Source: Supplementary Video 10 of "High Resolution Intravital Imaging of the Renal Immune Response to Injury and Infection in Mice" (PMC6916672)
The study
The authors stabilise the exposed kidney of living, anaesthetised mice under a vacuum window and film immune cells in the superficial cortex by confocal microscopy, in unchallenged tissue and after local injury or infection.

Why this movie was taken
Uropathogenic E. coli (UPEC, about 5 x 10^5 cfu) were microinfused into a single renal tubule of a CX3CR1-Cre:Rosa-Tomato mouse. Magenta: GFP-expressing bacteria. Green: CX3CR1-positive cells, the resident renal mononuclear phagocytes (rMoPhs; tdTomato). Blue: Alexa Fluor 647 dextran tracer infused with the bacteria, marking the injected tubule. Neutrophils were labelled but their channel is left out here. Single panel; fourteen z-stacks (53.5 µm deep), one every 5 min, from 90 to 155 min after infection, shown as 3D projections exported at 9 fps. 20x objective, 0.7 zoom. The printed clock is h:min:s. Scale bar 50 µm. Text captions were added by the authors.

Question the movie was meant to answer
How do the bacteria and the CX3CR1-positive cells in and around the infused tubule behave over this period?

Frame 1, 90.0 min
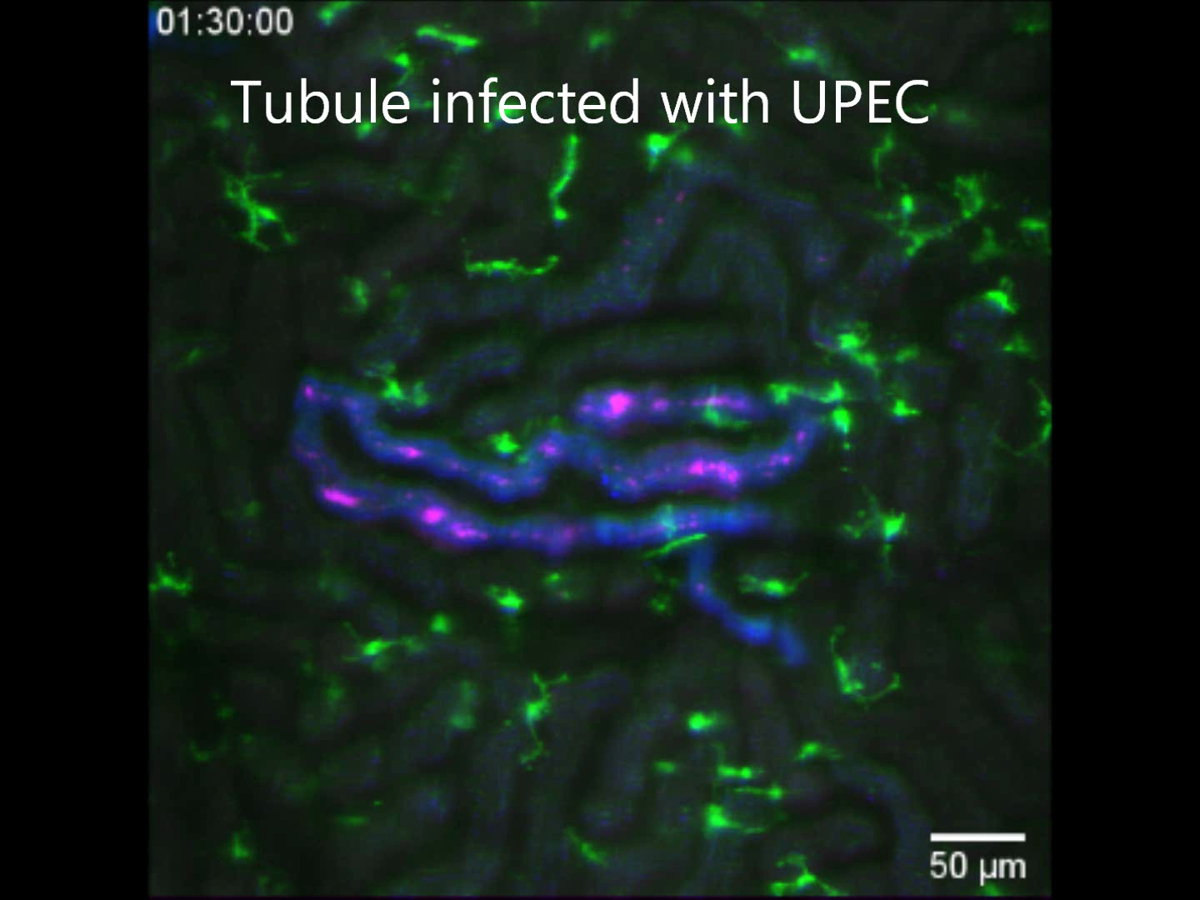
The infused nephron is a single convoluted tubule folding through the superficial cortex, its loops marked by dextran, probably both in the lumen and taken up by the epithelium. Filtrate normally flows through such tubules while the epithelium, proximal in most superficial loops, reabsorbs solutes and small proteins. Between tubules lies a thin interstitium with peritubular capillaries, where CX3CR1-positive phagocytes (rMoPhs) sit and extend processes. The experiment asks whether these resident cells move, change shape or take up bacteria when UPEC colonise one lumen.

At 90 min the infection is established but confined mainly to this nephron. GFP bacteria form bright clumps and scattered puncta along the dextran-marked loops, with long stretches nearly empty. Such patchiness suggests attached groups resisting flow; in other work UPEC adhere to tubule epithelium through fimbriae. Trapping in a sluggish lumen could look similar. A few puncta also lie in a fainter neighbouring segment, perhaps another stretch of the same nephron.

The rMoPhs are spread throughout the cortex, many still branched, others compact or stretched between tubules. Several touch or overlie the infected loops, especially near one bend, but no continuous cuff surrounds them. In this projection, overlap cannot prove entry into the lumen. Neutrophils, though labelled, are not displayed, so their contribution is hidden.

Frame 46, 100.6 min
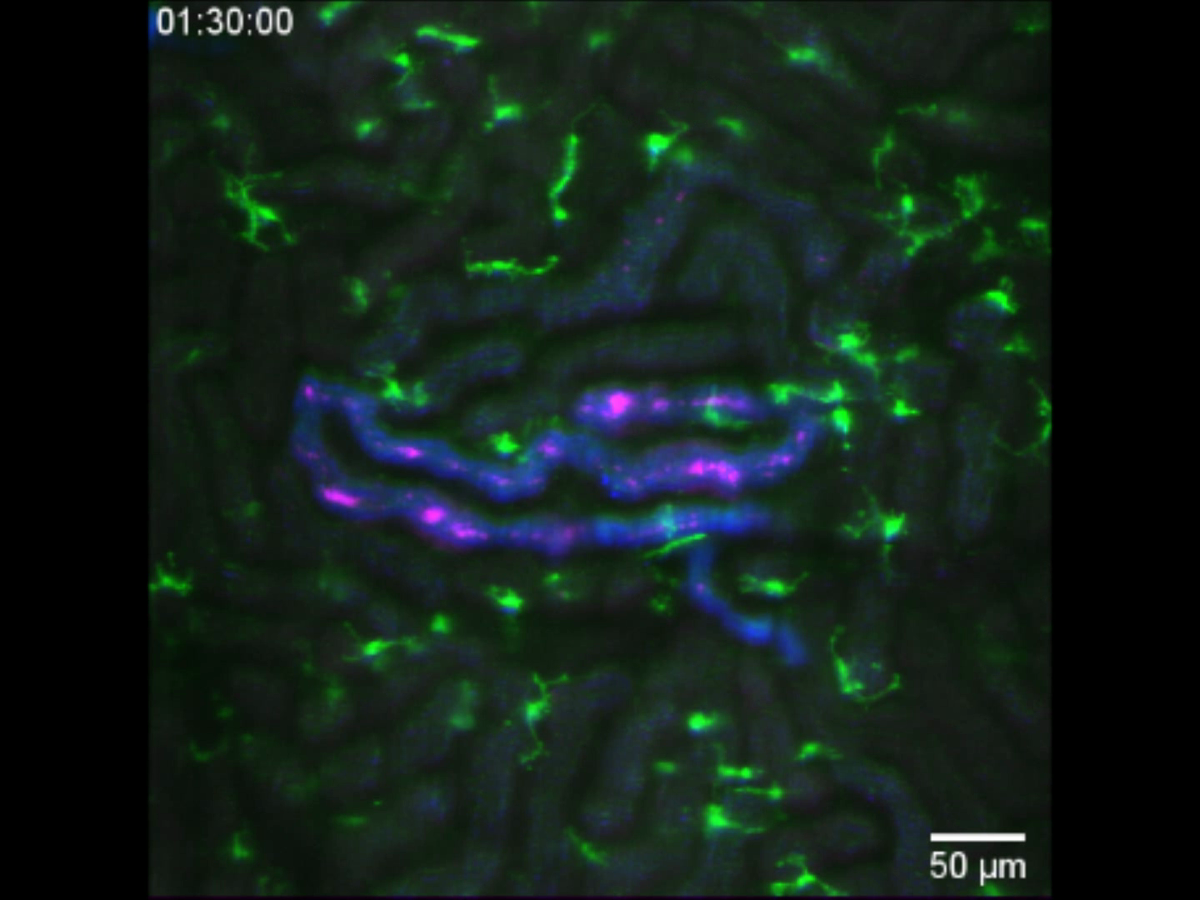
The infection has not advanced here: the printed clock still reads 1:30:00, so this is the same moment of tissue, and the apparent ten minutes are a held frame. The UPEC clumps, the dextran-marked loops and every phagocyte process match exactly. That sameness therefore says nothing about whether the bacteria are firmly attached or the rMoPhs are sessile.

With the title gone, more of the resident network is exposed: several compact or short-branched rMoPhs lie between uninfected tubules well away from the infused loops, and the elongated cell nearby extends a very fine process from its far end. The phagocytes thus populate uninfected cortex as well as the infected nephron's surroundings, which fits a resident network more than cells already drawn in to the bacteria. These distant cells provide a useful internal comparison: a local response should change the cells touching the infected loops more than these.

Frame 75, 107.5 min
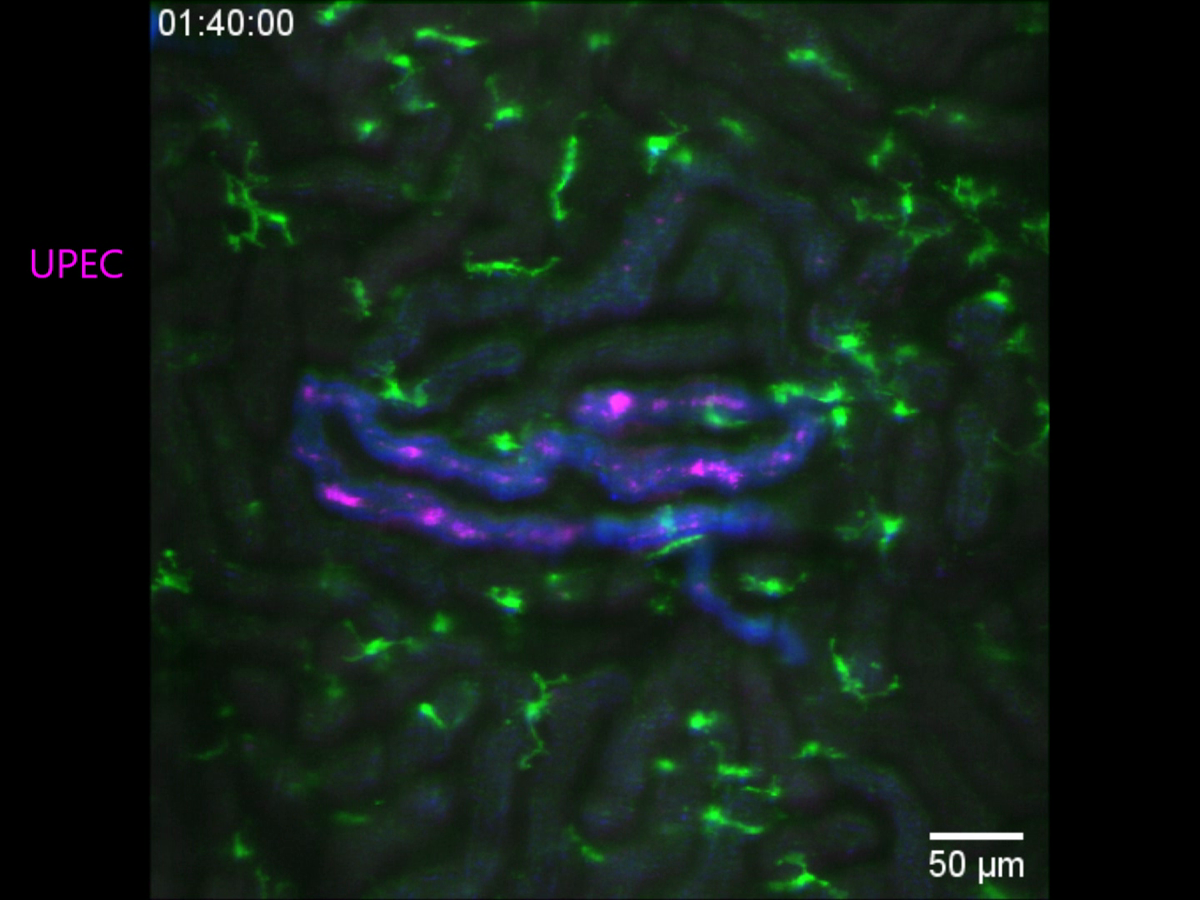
The rMoPhs are now visibly probing their surroundings while staying anchored. The clock has advanced to 1:40:00, so this is ten minutes of real change. The large branched cell far from the infected nephron keeps its position but redraws its arbor, putting out a knobbed branch on one side. The elongated cell has lost the fine process from its far end, and branched cells in the cortex beyond the opposite bend also rearrange their arms. Such remodelling without displacement probably reflects actin-driven surveillance of the interstitium. Because it occurs well away from the bacteria, it need not be a response to them. The cells touching the infected loops change little and gather no obvious newcomers.

The main UPEC clumps hold their places along the tubule, now real support for attachment or trapping rather than free flow. One clump in the lower limb looks dimmer and less compact, perhaps through partial dispersal or a slight focal shift. No clear spread into new segments or bacterial uptake by rMoPhs is visible.

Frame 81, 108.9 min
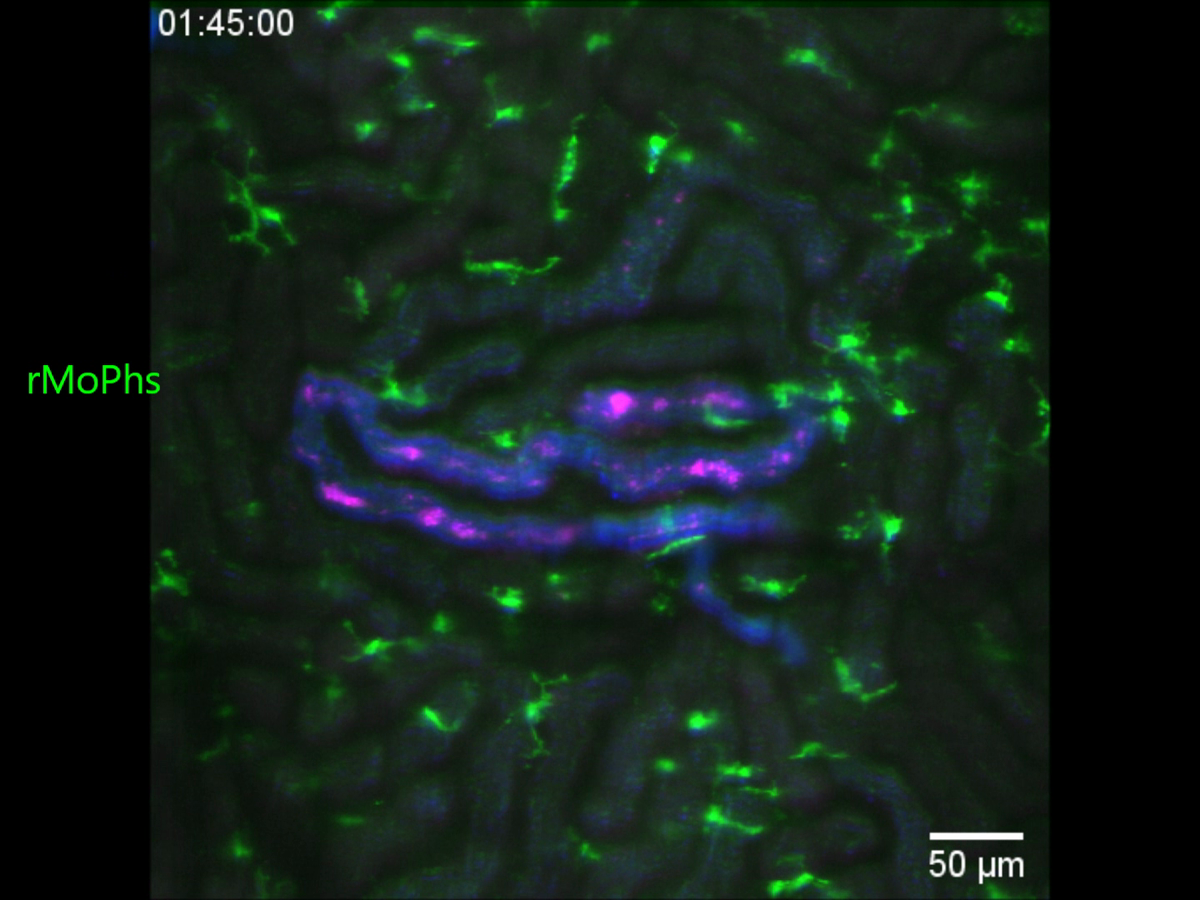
Over these five real minutes (clock 1:40 to 1:45), the rMoPhs keep sampling in place, extending and withdrawing processes while their cell bodies barely shift. The elongated cell between uninfected tubules again has a fine process at its far end, so the loss noted earlier was probably one phase of a repeating cycle. The large branched cell thins the knobbed branch it had just made and redraws its tips. A cell arched beside a tubule beyond the dextran-filled side limb withdraws part of its long arm. Actin turnover could drive remodelling at this pace.

Next to the infected nephron, the compact phagocyte in the hollow of the middle limb loses about a third of its signal, the first clear change in a cell touching the loops. It may be pulling in its cytoplasm or flattening out of view. The rMoPh signal along the phagocyte-rich bend also becomes somewhat thinner. Similar activity far from the bacteria still argues against a purely local response.

The UPEC clumps keep their positions and approximate size, consistent with continued attachment or trapping. No rMoPh recruitment or bacterial uptake is evident.

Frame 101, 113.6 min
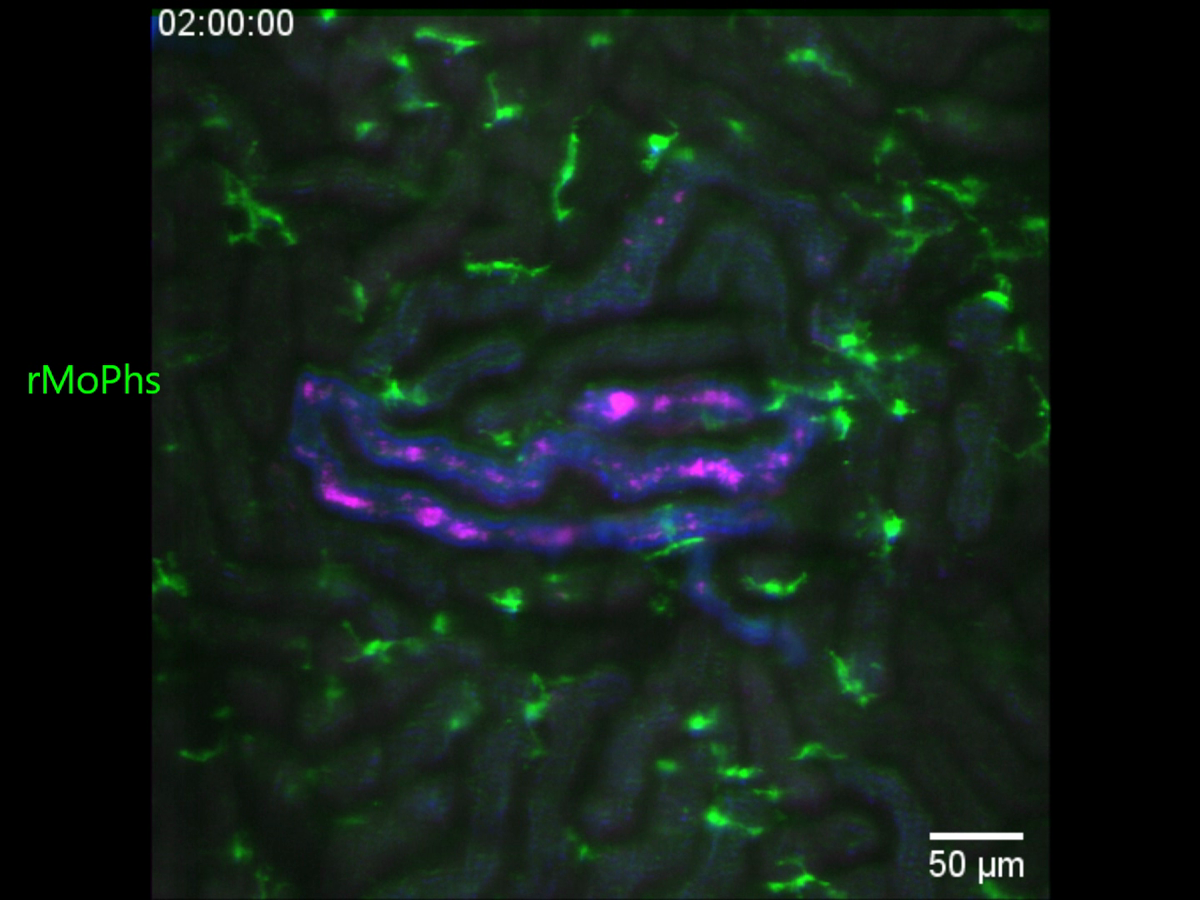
The UPEC population builds up gradually along the loops it already occupies, while the rMoPhs keep remodelling in place. Over these fifteen real minutes (clock 1:45 to 2:00), the bacterial signal in the nephron rises by about a sixth, around existing clumps and along the part of the middle limb leading to the phagocyte-rich bend. Division of retained bacteria is plausible, since attached UPEC in rat tubules multiply to fill the lumen within 4 to 5 h [PMC3044688], but rising GFP or local redistribution could contribute. The other part of the middle limb shows a faint diffuse glow along its wall, of unknown origin, besides discrete puncta. Dextran is now fading in the loops. The infection shows no clear spread beyond the nephron.

The rMoPhs respond unevenly. Below the infected nephron, a branched cell withdraws its lower arm. The curved phagocyte beside the short upper infected limb fades step by step to about a quarter of its signal, and the compact one in the hollow of the middle limb also shrinks. An arched cell at an uninfected tubule vanishes too, but in a single step. The different pace suggests different causes: a depth change for the arched cell, and perhaps gradual retraction for the two beside the infection. The denser bacterial signal has drawn no visible rMoPh accumulation.

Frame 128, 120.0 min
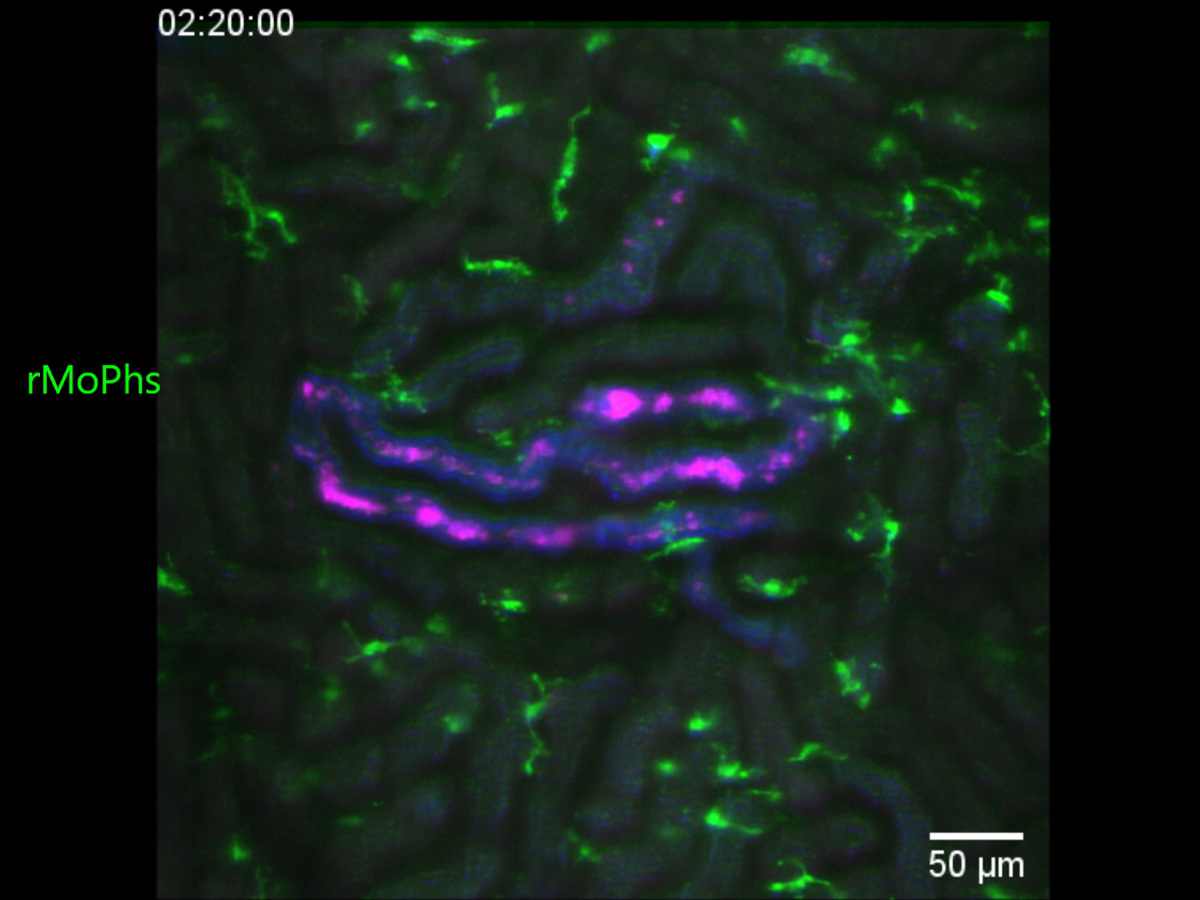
The UPEC population keeps building up in place, and faster. Over these twenty real minutes (clock 2:00 to 2:20), its signal rises by about 40 per cent: clumps thicken and merge into longer streaks along the middle and lower limbs, and the dim stretch of the lower limb brightens. The sparse puncta in the fainter upper segment also intensify while holding their positions. Growth of attached or trapped bacteria explains this better than flow carrying cells between sites, though rising GFP per bacterium remains possible. I see no clear escape into the interstitium.

The rMoPhs stay anchored, but two next to the infection break up. The branched cell well below the nephron gradually re-extends a long lower process, then loses its upper side arm, supporting reversible sampling. In the final five minutes, a compact cell beside the upper bend and another just below the nephron abruptly turn into small fragments. Distant cells and the tubules around them hold their signal through that step, so a general depth change does not explain it. In the authors' companion recording of this same field, with neutrophils displayed, neutrophils gather on the cell below the nephron from 2:10. Contact with them could have reshaped or damaged it, but this is a guess. No rMoPhs accumulate despite the greater bacterial signal.

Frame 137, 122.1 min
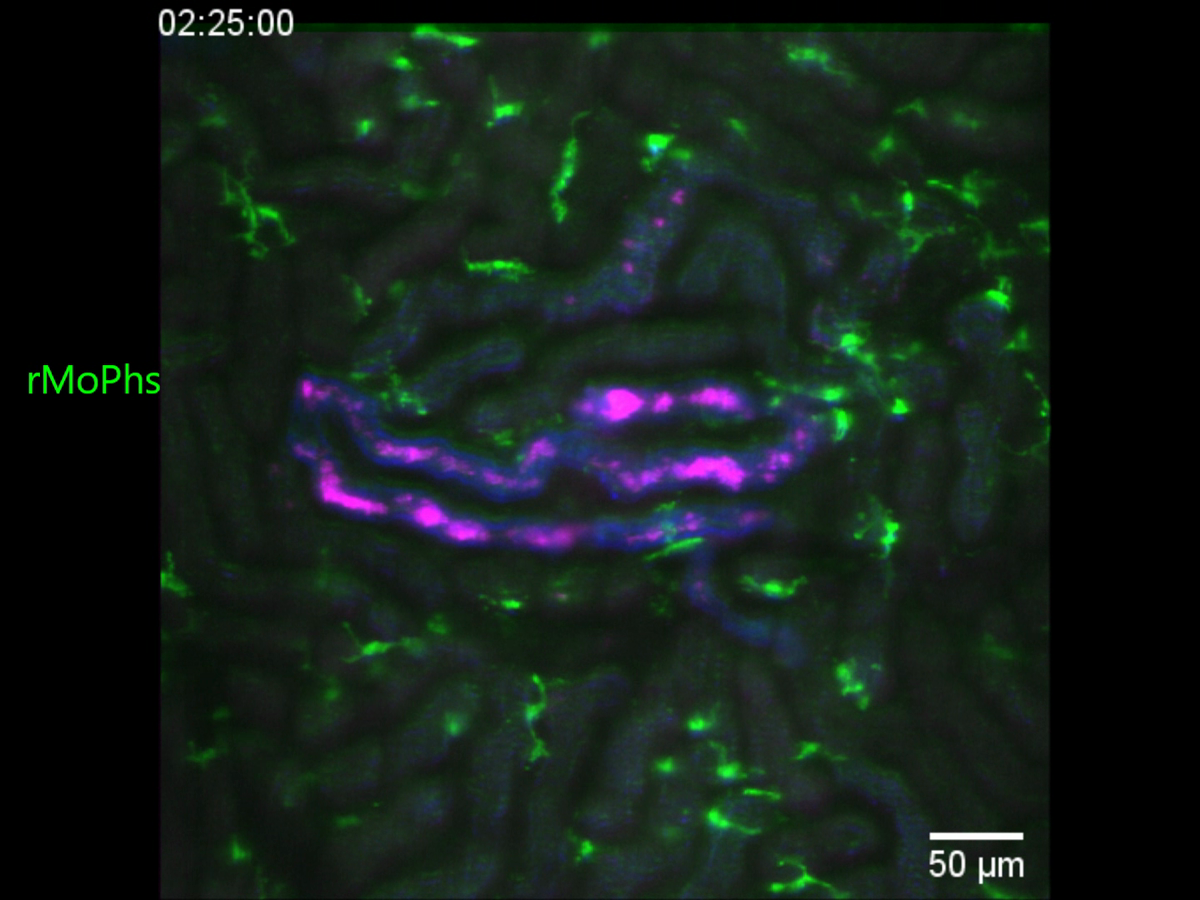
The rMoPhs continue sampling from fixed positions, and one five-minute step (clock 2:20 to 2:25) is enough to redraw their tips. The branched cell well below the nephron keeps its body in place while its upper process thickens and its lower process ends in a small splayed foot. Just beyond it, a compact cell sends a new short arm upward. The elongated cell between uninfected tubules thins its fine end process again. Closer to the bacteria, a phagocyte at the rich bend becomes more hooked. Probing therefore continues both near and far from the infection.

The cell beside the upper infected bend stays fragmented and dims further, and the small cell below the lower limb shrinks by about a third. Their break-up was not a momentary flicker; it continues while most other cells hold their signal.

The UPEC keep their sites but brighten by roughly 14 per cent. That is about what five minutes would add if retained bacteria doubled every 25 to 30 minutes, though more GFP per cell could mimic it. No rMoPh recruitment or clear bacterial uptake is visible.

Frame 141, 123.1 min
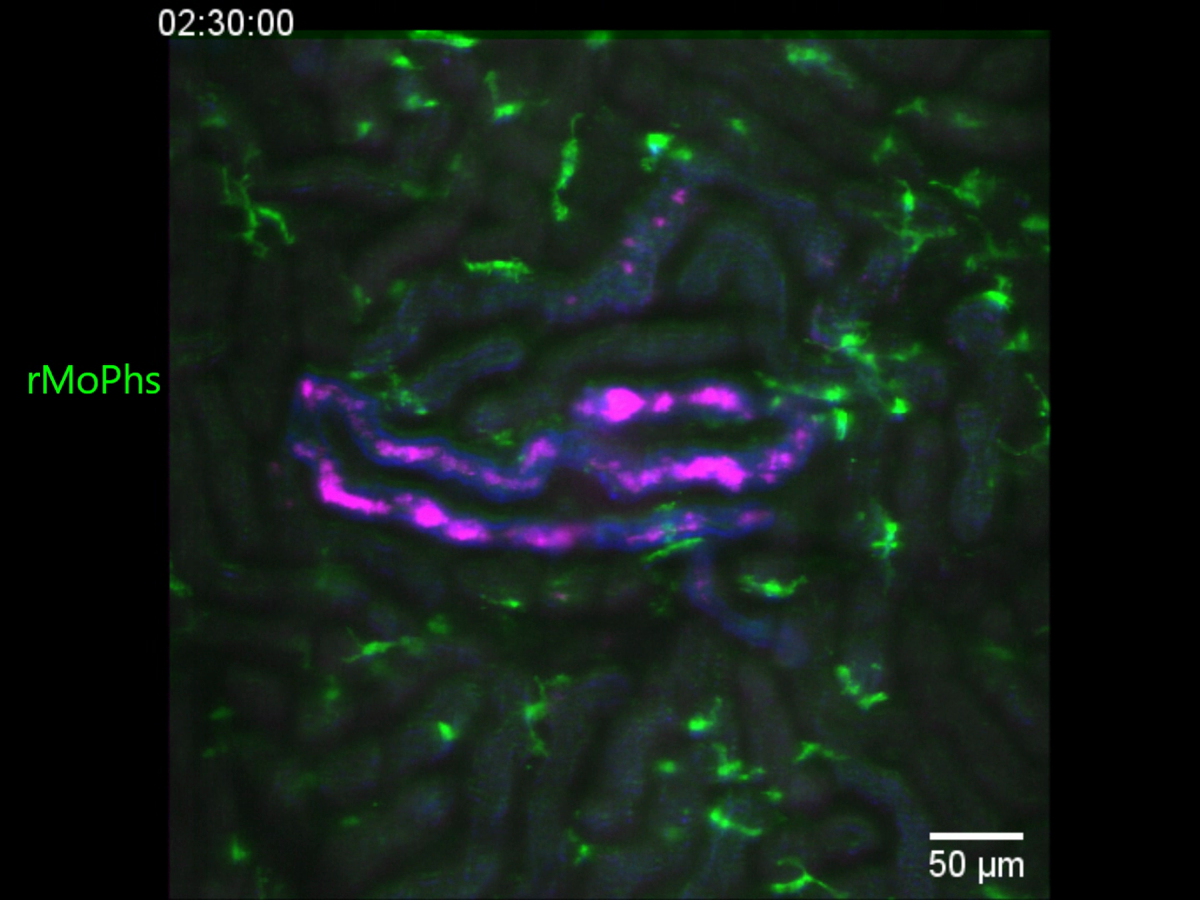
The rMoPhs keep reshaping from fixed positions, and the clearest probing in this five-minute step (clock 2:25 to 2:30) is away from the bacteria. The branched cell well below the nephron draws material back toward its body: its thick upper process thins, its splayed lower foot shrinks, and a side branch near the top becomes more distinct. The foot was therefore short-lived, as expected of a probing contact. A compact cell nearby lengthens its upward arm, while a thin phagocyte profile just beyond it shortens to a small spot. In the cortex above the nephron, another cell raises a new process.

By contrast, the elongated phagocyte lying against the lower infected limb stays in place with much the same shape, despite lying beside UPEC. Proximity to infected epithelium is thus not visibly enough to mobilise it, perhaps because the tubule wall and basement membrane separate it from the luminal bacteria.

The UPEC clumps keep their positions but gain about 16 per cent in signal in this single step, spread over all the loops. Steady gain everywhere at once fits division of retained bacteria better than delivery by flow.

